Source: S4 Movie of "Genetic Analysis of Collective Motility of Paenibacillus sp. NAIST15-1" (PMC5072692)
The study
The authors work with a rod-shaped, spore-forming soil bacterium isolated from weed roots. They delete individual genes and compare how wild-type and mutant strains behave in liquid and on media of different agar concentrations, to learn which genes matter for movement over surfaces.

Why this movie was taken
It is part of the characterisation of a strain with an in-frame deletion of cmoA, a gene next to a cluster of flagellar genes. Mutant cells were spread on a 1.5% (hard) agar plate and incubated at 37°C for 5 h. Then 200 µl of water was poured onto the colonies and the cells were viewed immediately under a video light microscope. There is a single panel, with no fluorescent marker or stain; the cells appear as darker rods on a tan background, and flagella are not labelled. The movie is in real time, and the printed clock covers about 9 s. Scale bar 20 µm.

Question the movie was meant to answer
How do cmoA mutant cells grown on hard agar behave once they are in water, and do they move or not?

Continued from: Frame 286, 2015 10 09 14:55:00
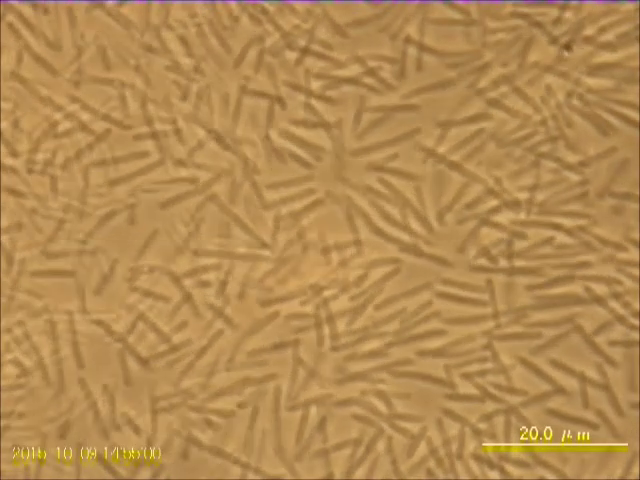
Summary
Flagellated *Paenibacillus* rods need fluid around them for their rotating filaments to produce useful thrust; on hard agar, friction and capillary forces oppose it. The freshly flooded *cmoA* mutants start as crowded rafts and crossed rods around gaps (14:54:51) and reshuffle within the first second. Clearly moving patches advance at about 15–25 µm/s, two or three body lengths a second, mostly along the rods' long axes. Crossing layers form lattices that dissolve within tenths of a second. The centre thins and refills around :55, and a slanted band that forms at :57 breaks up by :58. At :00 rods radiate around a nearly empty hub. Throughout, a dense flank keeps its shared orientation and moves more slowly than the rest, while its members change, probably through steric contact and shared fluid motion. A minority of cells are held, some for under two seconds and a few for most or all of the movie. Movement does not visibly slow over nine seconds.

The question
Clearly, for movement itself: once in water, *cmoA* mutants grown on hard agar move vigorously. The frames from :51 to :53 show it first, and those at :55, :57 and :00 show neighbourhoods completely rearranged. Rods advance end-first, neighbouring patches often head in opposite directions, and the field as a whole has almost no net motion (about 1 µm/s), so active swimming explains the movement better than Brownian motion or one current, although residual flow may carry some cells. Rods that keep their places show that the field itself does not slide. Working flagella are therefore very likely, but not seen. In a companion movie of flooded wild-type colonies, moving patches reach similar speeds, so the mutant shows no obvious swimming defect. In another, *cmoA* mutants at the edge of a colony on softer agar, without poured water, mostly keep their places from frame to frame. That contrast fits a need for water, but agar and culture differ. This movie does not show the same cells before flooding or a non-flagellated mutant, so it cannot by itself establish that water restored movement. A surface-wetting role for CmoA fits, but rests on the authors' other work.

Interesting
1. The dense flank stays aligned while sparser regions repeatedly lose order. Density may set alignment in these long rods, the flank may inherit it from growth on agar, or its slower cells, some of them held, may simply take longer to reorient (moderate confidence). Tracking cells at several seeding densities, with short-cell and non-flagellated controls, would separate these.

2. Rods form radial groups within a second, around crowded hubs at :53 and an empty one at :00. They may be colliding groups, cells avoiding or stopping at something unseen, or chance (low confidence). High-speed imaging with labelled flagella would reveal direction, and comparison with randomised tracks would test chance.

3. Some cells hold still amid swimmers. A thin upright rod comes to rest across the flank at :52 and stays until the end, tilting a little; several faint rods at the left, apparently in another focal plane, also never move. On the left, a round body that reappears at one spot from :55 to :57 may be a rod held by one end. In *Bacillus subtilis* swarms, isolated cells stall where liquid is locally depleted (PMC11623706), but this field is flooded, so adhesion to the agar or idle motors seem likelier (high confidence for holding, low for cause). The flooded wild-type movie shows few such cells, but one field of each strain cannot show a difference. Focal sectioning, flagellar labelling and gentle flow over both strains would test this.

